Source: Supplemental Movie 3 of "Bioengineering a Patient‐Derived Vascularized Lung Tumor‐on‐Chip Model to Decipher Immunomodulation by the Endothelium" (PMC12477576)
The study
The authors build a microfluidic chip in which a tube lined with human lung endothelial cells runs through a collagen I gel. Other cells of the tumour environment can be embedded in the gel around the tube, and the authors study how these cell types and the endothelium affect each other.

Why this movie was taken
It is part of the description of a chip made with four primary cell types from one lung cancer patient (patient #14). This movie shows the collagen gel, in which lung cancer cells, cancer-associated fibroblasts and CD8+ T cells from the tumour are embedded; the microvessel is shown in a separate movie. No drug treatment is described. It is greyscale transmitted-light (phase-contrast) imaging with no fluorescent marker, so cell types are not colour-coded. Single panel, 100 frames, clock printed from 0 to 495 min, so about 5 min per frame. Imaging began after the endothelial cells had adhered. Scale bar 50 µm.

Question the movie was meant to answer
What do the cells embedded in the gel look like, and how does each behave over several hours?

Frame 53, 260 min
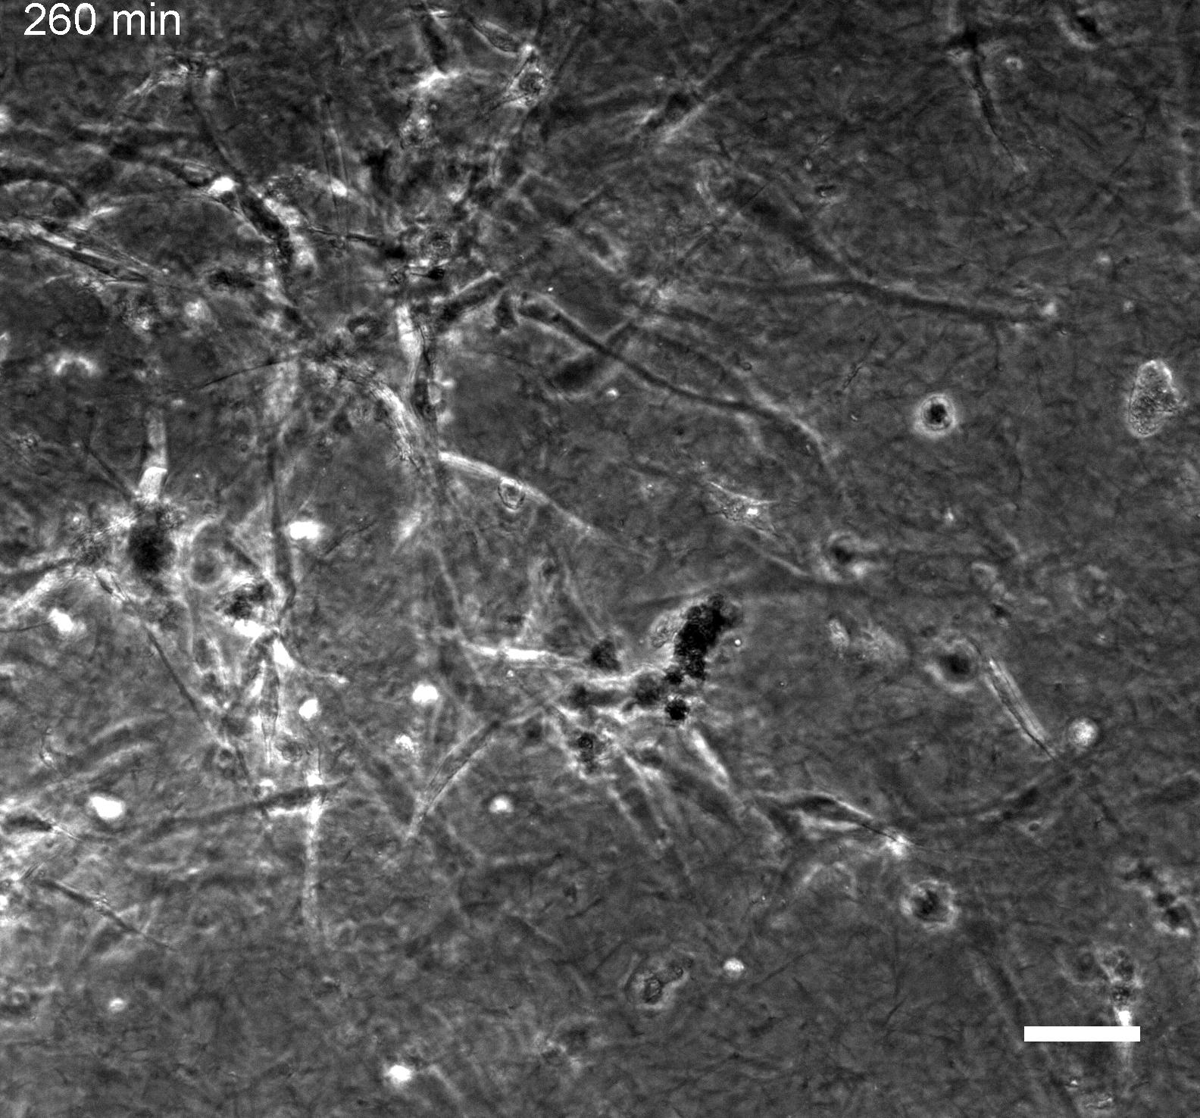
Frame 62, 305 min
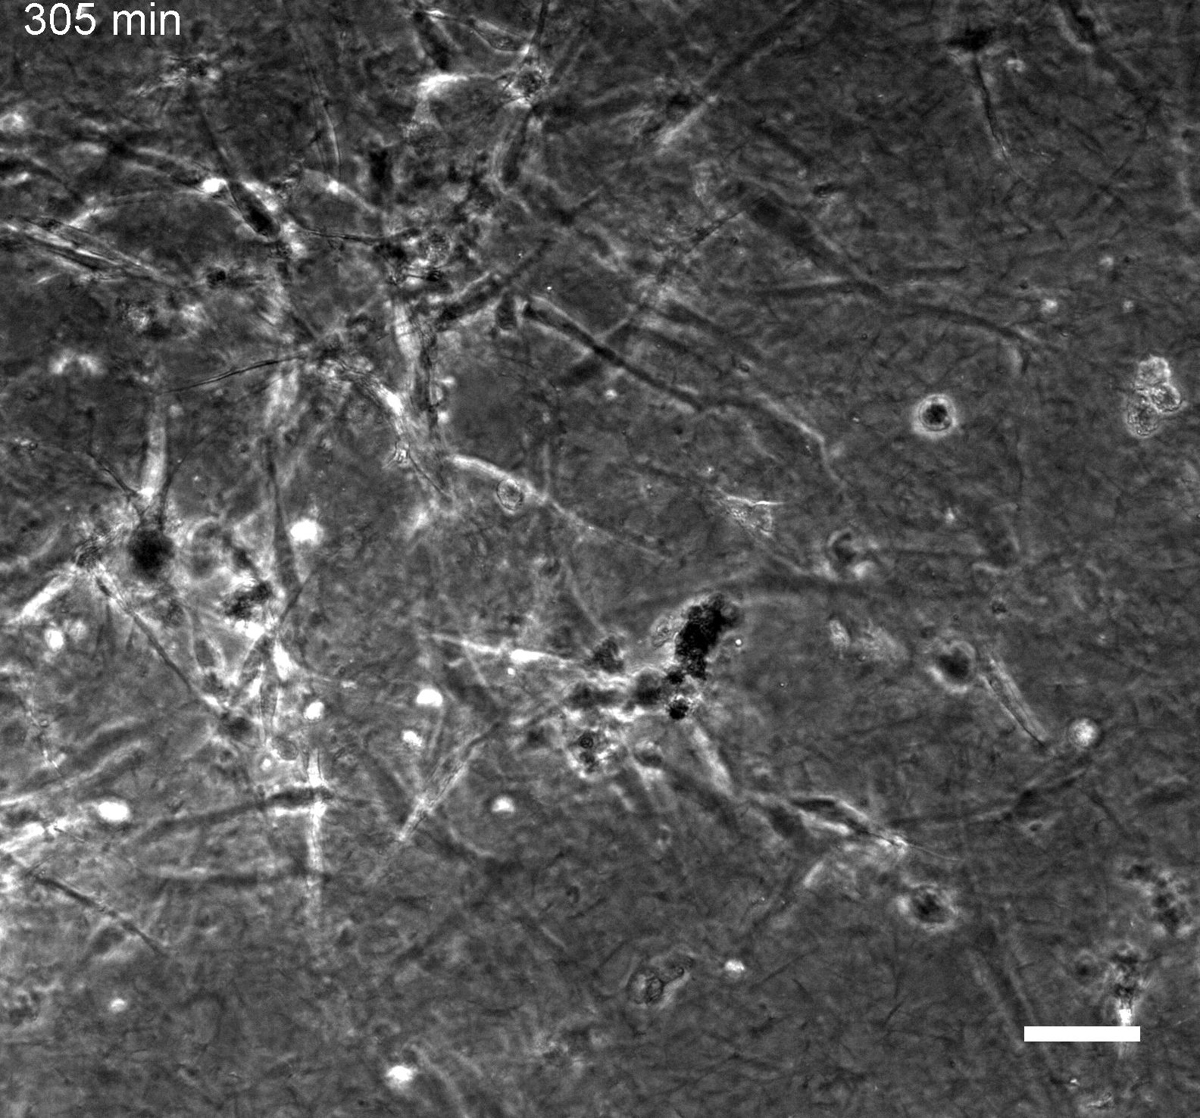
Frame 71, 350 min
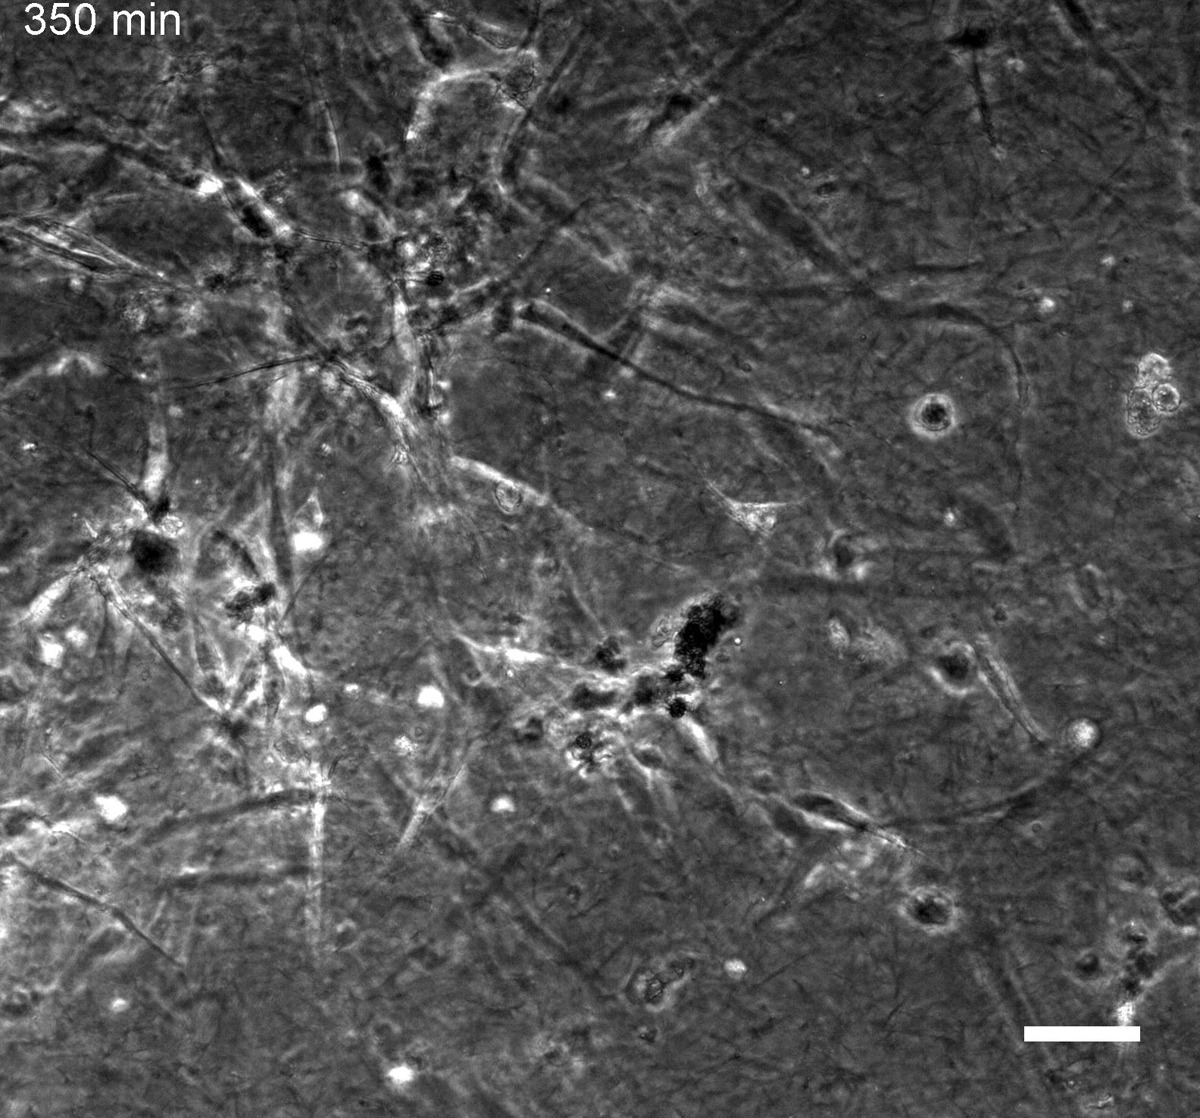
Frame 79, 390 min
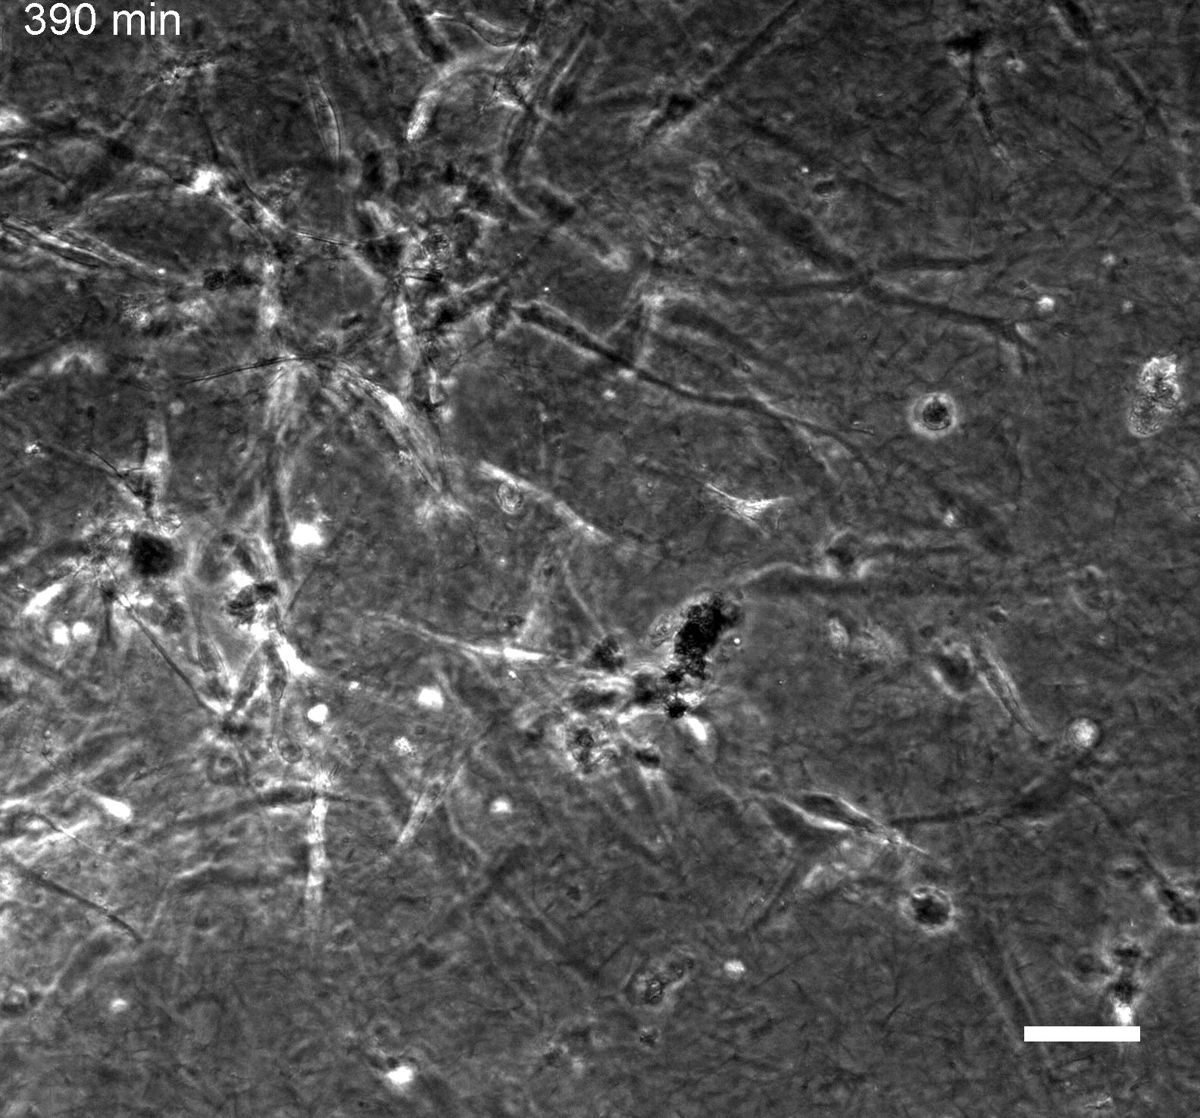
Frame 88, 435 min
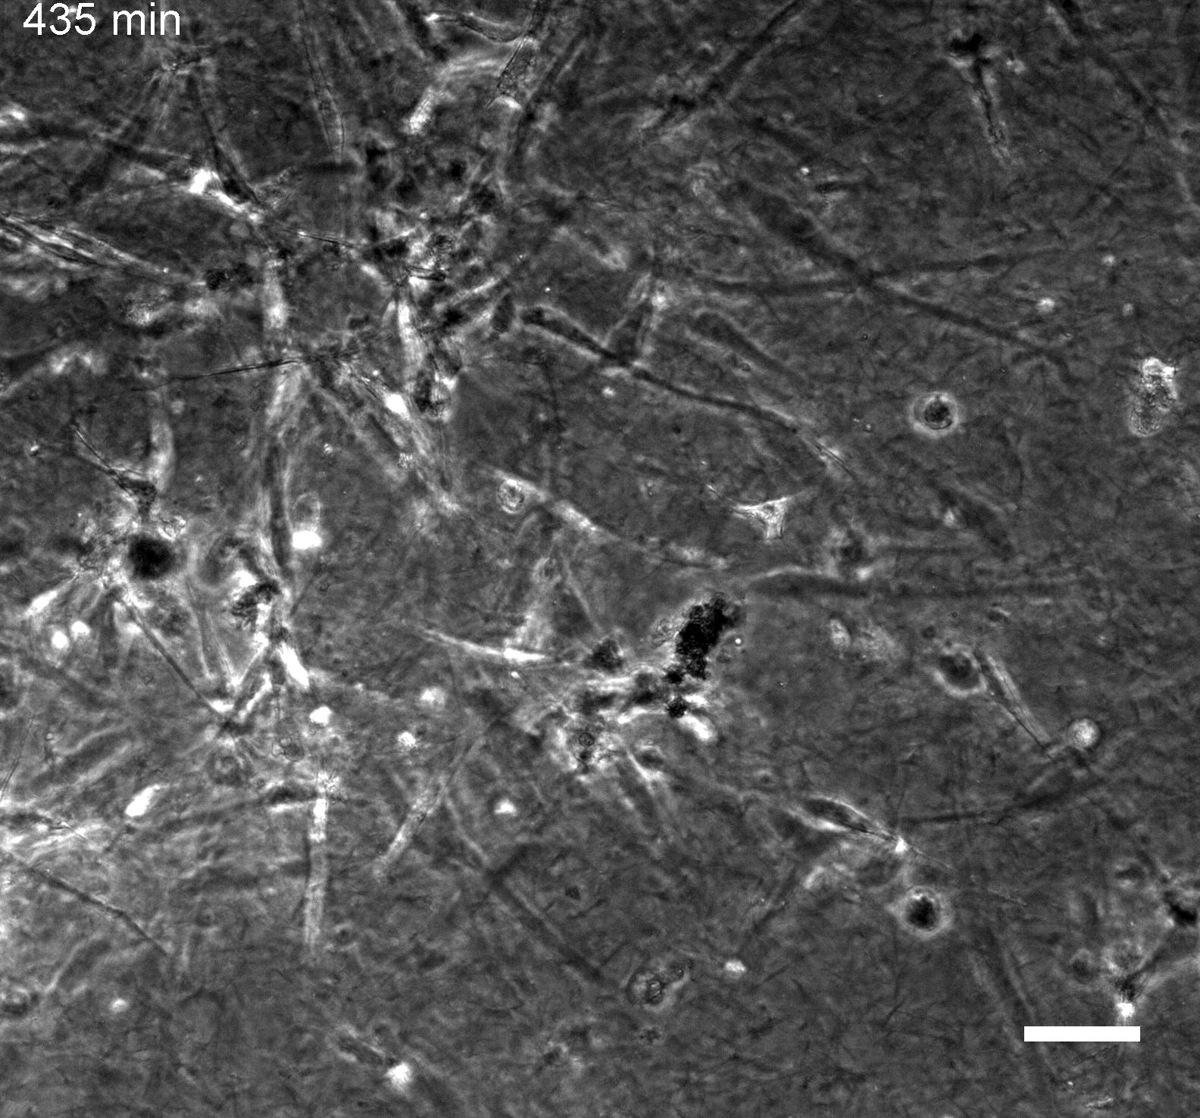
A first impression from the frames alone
A long, straight, multi-strand cord builds up from the dark clump across the sparse gel. Seen: early in the movie only a short curved process leaves the clump on this side. From about 260-300 min a straighter strand is distinct. By 420-495 min several nearly parallel strands run well over 100 µm from clump to margin and persist. The notes follow the process pointing back to the network, not this cord. Inference: CAF processes may be recruiting each other along collagen aligned by traction, which would make the clump an organising anchor. Slow focal drift could also reveal strands that were already there.

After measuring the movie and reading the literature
An existing dark strand lengthens; no cord assembles
In one lung-tumour gel, a long dark strand beside a dark clump was mostly there from the start; over eight hours about 35 micrometres more became visible at its far end and it darkened and straightened, as expected of an ordinary elongating fibroblast, although a change of depth is not ruled out.

Fibroblasts in collagen make very long, thin processes that extend and retract over hours. The first reader thought a long, multi-strand cord builds up from a dark clump, perhaps by fibroblasts recruiting each other along collagen aligned by traction. The pixels support a smaller claim, about one strand in one movie. The tests that would settle its cause (depth, membrane, collagen, cell marker) cannot be run on this recording, and the one test of tip advance was mixed.

Most of the cord is there at the start. In the first 50 minutes a blurred dark band already runs about 95 µm along this line, in 5 of 5 positions measured, and a second, upper strand is there too. Both become easier to see late. The "several parallel strands" are the band, its pale edges and this upper strand.

What is new is the far end. About 35 µm beyond the old tip turns dark after about 320 minutes, by 22.6 grey levels; none of 61 other lanes changes half as much. Whether a tip advances is less clear. Over the whole far end there is no order in time (p=0.62-0.82), and a separate step fit gave p=0.11, partly because another process crosses there. In a cleaner window, chosen after seeing the data, nearer positions change first (rho 0.60-0.94); a simulated all-at-once change is rejected for two of three bin widths in the shorter form of that window. But about 23 µm of it darkens within 15-20 minutes at those widths. Nearby debris and gel keep their sharpness, so global defocus is unlikely; one structure rising or tilting into view is not excluded. The older part darkens late without order.

I find no support for the clump as an organising anchor. A process passes over its upper edge in mid-movie and the band later tapers near it, but contact in depth cannot be seen. Weak tracking of gel patches shows no common pull to the clump, and no cell is seen joining another. At least one sharp elongated cell away from the clump also lengthens in this field (by eye).

The simplest reading, at about 0.6, is one or two CAF-like cells lengthening and straightening. The paper describes CAFs as very elongated, with long protrusions and slow-moving; Figure 6A contains the band unmarked. Protrusion growth of lung fibroblasts in microfluidic collagen to about 50 µm in four hours has been measured (PMC10006167). No second gel recording exists in which to seek a repeat. The finding is real in part, ordinary, and of low interest.

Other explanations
1. A structure already present rises or tilts into view, or focus changes (about 0.3 for the far part; about 0.5 for the late darkening of the old part). For: blurred band, near-simultaneous darkening of about 23 µm, no order over the wide window or the old part, and one particle sharpening steadily from 6.1 to 7.6. Against: debris (4.4 to 4.3) and gel texture (2.2 to 2.4) keep their sharpness, 0 of 61 other lanes change likewise, and 2 of 3 bin widths reject the all-at-once model in the post hoc window. Methods describe projections of seven planes at 3 µm for such videos, which would blunt global drift; use for this exact movie is inferred. Movement of this one structure in depth remains open.

2. Several CAFs recruiting one another into a traction-aligned cord anchored on the clump (about 0.05). For: late parallel lines near the clump. Against: strands present from the start, 0 joining events seen, and in the 7 patches nearest the cord net movement by 470 min was at most about 1.2 px (0.5 µm) without a common pull to the clump. That measurement is weak (err 0.4-0.8), and at 250 min one patch moved 2.6 px. Earlier alignment cannot be excluded.

3. A second cell sliding along the first (about 0.15, overlaps the best reading). For: a process passes the clump mid-movie and the old band thickens late. Against: no travelling body can be tracked.

4. Compression or display artefact (<0.03). A faint fixed vertical edge near x about 895 affects local contrast only.

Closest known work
Nearest: PMC10006167 (opened, passages): lung fibroblasts in a microfluidic 3D collagen device, phase contrast every 5 min; protrusion growth and retraction measured, lengths up to about 50 µm in 4 h. Same: lung fibroblasts, collagen, protrusion lengthening on this length and time scale. Differs: monoculture, full-depth stacks, 4 fibroblasts per condition quantified, no clump. Left as new here: only that a similar lengthening may occur beside a dark clump in an autologous tetraculture; no new mechanism.

PMC6342997 (opened, passages): fibroblasts including lung CAFs with long protrusions ("strings") in collagen, time-lapse with cancer cells migrating on them. Differs: its subject is cancer-cell travel on the strings.

PMC2764386 (opened, introduction): on-the-spot protrusion and retraction of fibroblasts drives early collagen contraction. Differs: ocular fibroblasts, force measured.

PMC9936192 (not opened, abstract opening): CAFs remodel collagen structure; relevant only if fibres had been imaged here.

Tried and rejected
Fixed-lane kymographs were too coarse; replaced by centre-minus-flank lanes. Step fits over x>=990 gave p=0.11. Onset order over x 984-1090 gave nothing (p=0.62-0.82) and over the old part nothing (p=0.32-0.50). The ordered result exists only in the post hoc window x 1012-1076, and at 4 px bins it vanishes without the last 10 px. A tip speed of 0.7-0.9 µm/min is withdrawn as unreliable. The rear kymograph at the clump was inconclusive. Gel patch tracking is weak; it is used only to say no large common pull is visible. Positive control: the same lane measure follows the crossing process, bright peak 1018 to 1028 px between 130 and 230 min. Contact of the tip with the oval cell at about (1090,585) was considered, but that cell fluctuates from the start.

